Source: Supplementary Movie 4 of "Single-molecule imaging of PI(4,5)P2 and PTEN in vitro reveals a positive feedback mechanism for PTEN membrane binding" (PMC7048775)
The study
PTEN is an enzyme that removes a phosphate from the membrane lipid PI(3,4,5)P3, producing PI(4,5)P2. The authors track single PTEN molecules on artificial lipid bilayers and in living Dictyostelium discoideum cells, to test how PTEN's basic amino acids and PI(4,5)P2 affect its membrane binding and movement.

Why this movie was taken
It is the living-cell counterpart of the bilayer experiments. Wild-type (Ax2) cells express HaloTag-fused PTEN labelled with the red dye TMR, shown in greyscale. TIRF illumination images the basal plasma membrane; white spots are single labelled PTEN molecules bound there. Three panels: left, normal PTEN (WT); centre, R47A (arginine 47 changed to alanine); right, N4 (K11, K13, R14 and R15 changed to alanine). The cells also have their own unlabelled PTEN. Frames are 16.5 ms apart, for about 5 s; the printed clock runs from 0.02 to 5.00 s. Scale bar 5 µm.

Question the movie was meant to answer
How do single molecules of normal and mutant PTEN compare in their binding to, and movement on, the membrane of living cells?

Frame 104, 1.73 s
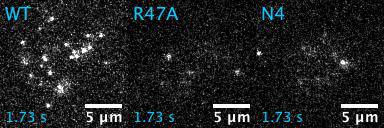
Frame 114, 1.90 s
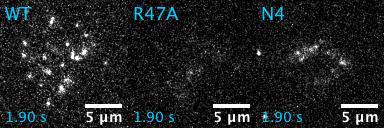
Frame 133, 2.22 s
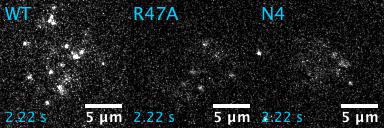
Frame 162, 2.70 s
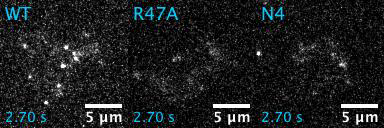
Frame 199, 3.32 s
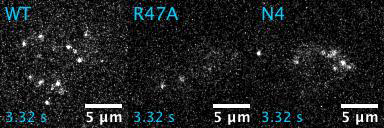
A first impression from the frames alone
A wild-type PTEN site is almost immobile for about 3.3 s. Seen: a molecule that settled above the right-hand row at about 1.5-1.7 s occupies the same point in nearly every displayed frame to 5.00 s. By eye it stays within roughly 0.15 µm, flickering and faint around 2.2-2.7 s. Inference: at the typical wild-type 0.1 µm²/s it should wander about 1 µm in 3 s, and nearby right-hand members do drift by about that much. The slow wild-type class may therefore contain a truly immobilised state, held by a protein, cortex or adhesion, alongside a slowly diffusing one. Lipid binding alone would not pin a molecule this way. Dye stuck to the glass under the cell is the main rival.

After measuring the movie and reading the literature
One nearly fixed PTEN spot, perhaps two molecules
One of 23 long-lasting PTEN tracks in one living amoeba stays within about a tenth of a micrometre for three seconds, but it may hold two molecules in turn or together, and its slowness overlaps a very slow, long-bound PTEN state that the same group had already described.

What cannot be tested comes first. The cause of the stillness needs latrunculin, HaloTag-only cells, two-colour PTEN and a fixed marker in the wild-type panel. None is available, and there is one wild-type cell.

What is seen: one spot, the least mobile of 23 long wild-type track segments. Nothing is at the site until about frame 88. A mobile, at first double, signal arrives, and by about frame 115 one spot has settled. It is then fitted in almost every frame, with scatter falling to about 0.04 µm per axis. Its apparent diffusion is 0.002-0.003 µm²/s, while seven neighbours measured the same way move at 0.03-0.10. The first reader's observation holds.

Two parts of the account need narrowing. First, it may not be one molecule. At frame 217 brightness steps up 1.7-fold and the image widens while the position holds. Nearby background did not rise, which speaks against the membrane simply nearing the glass. But 13 of 23 long tracks show a brightness step, so it does not mark this site as special. A single 3.3 s binding event is unproven either way.

Second, it is the end of a continuum, not a separate class. Over the whole record no simulated molecule with D of 0.01 or more stayed so still (0 of 500). Before the step alone, however, D of 0.01 gives a spot this slow in 55% of sets of 23. That reaches the published range.

Stuck dye is less likely than the reader feared, about 10%. The spot approaches, and its positions are ordered in time, unlike the glass spot (permutation P = 0.001 against 0.999). Scatter alone would not decide it, since noise simulated on busy cell background is as large, and stage or cell drift could mimic the slow wander.

The source paper fits two states in cells, the slower at about 0.11 µm²/s, and ascribes slowing to bound PI(4,5)P2. The same group had already reported a stable state at 0.01-0.03 µm²/s for wild type with an unidentified specific binding site, and at 0.04 for PTEN-G129E with a proposed membrane-integral partner and unconfined motion. So a PTEN anchor beyond lipid is an existing proposal.

The best reading is a clear single example of that known state, perhaps at a site that two molecules share. Whether some PTEN is truly trapped, and by what, is untested.

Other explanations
1) Small trapping site (pit, fold, protrusion, PI(4,5)P2-rich patch) shared by several molecules, about 20%. For: double at 89-103; x1.7 step and widening at 217 with position kept; background rings did not brighten (40.5 to 39.6 and 37.8 to 35.7), so no sign of the membrane coming closer. Against: brightness steps are common, 13 of 23 long tracks have one (7 up, 6 down), so the step is not special to this site and may be chance overlap or track exchange; no marker. Two places in the N4 panel are also detected in about 75% of frames, cause untested. 2) Dye or PTEN stuck to glass, about 10%. For: scatter alone does not exclude it, because simulated noise is 0.003-0.006 µm² with dark background but 0.010-0.020 with busy cell background, observed 0.004-0.014. Against: approach and settling; positions are ordered in time, unlike a fixed emitter (permutation P = 0.001 overall and 0 of 1000 in each phase; glass spot P = 0.999). Limit: stage or cell drift could give the same slow wander. 3) Ordinary D1 of 0.11 by chance, about 1%: 0 of 500. 4) Frozen frames: rejected.

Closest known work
Nearest: PMC6203803 (opened): wild-type Dictyostelium PTEN, same group; three states, D 0.01-0.03, 0.05-0.08 and 0.43-0.75 µm²/s, slowest dissociation 0.11-0.22 per s, and a proposed specific binding site of unknown identity. Same: a separate long-lived, very slow state held by more than the primary contact. Differs: described as diffusing, not fixed. Left as new: only one spot at apparent D 0.002-0.003, possibly shared by two molecules. PMC3542079 (opened): PTEN-G129E, D1 0.04, state 1 ascribed to a membrane-integral partner plus PI(4,5)P2; linear, unconfined MSD; signal loss 0.1 per s for immobile molecules in fixed cells. PMC4161299 (opened): three states plus hopping; no fixed class in the passages read. PMC10022678 and PMC4648588 (abstracts only): three free states of Dictyostelium transmembrane proteins; immobile EGFR in coated pits.

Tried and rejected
Duplicate frames: none. Chance confinement at D 0.11: rejected. Fast rattling in a cage: suggested by MSD 0.009 against 0.0013 µm² for glass and lag-1 correlation -0.49, withdrawn because simulated noise spans it. A separate immobile population: not seen, a continuum. The step at 217 as special evidence of a shared site: weakened, 13 of 23 tracks step. A height change as cause of the step: not supported, ring background flat. A clear gap from the published stable state: not held before frame 217 once the choice of 1 from 23 is counted. A perfectly fixed emitter: rejected, apart from drift. Bilayers as negative control: not equivalent, diffusion there is about ten times faster.

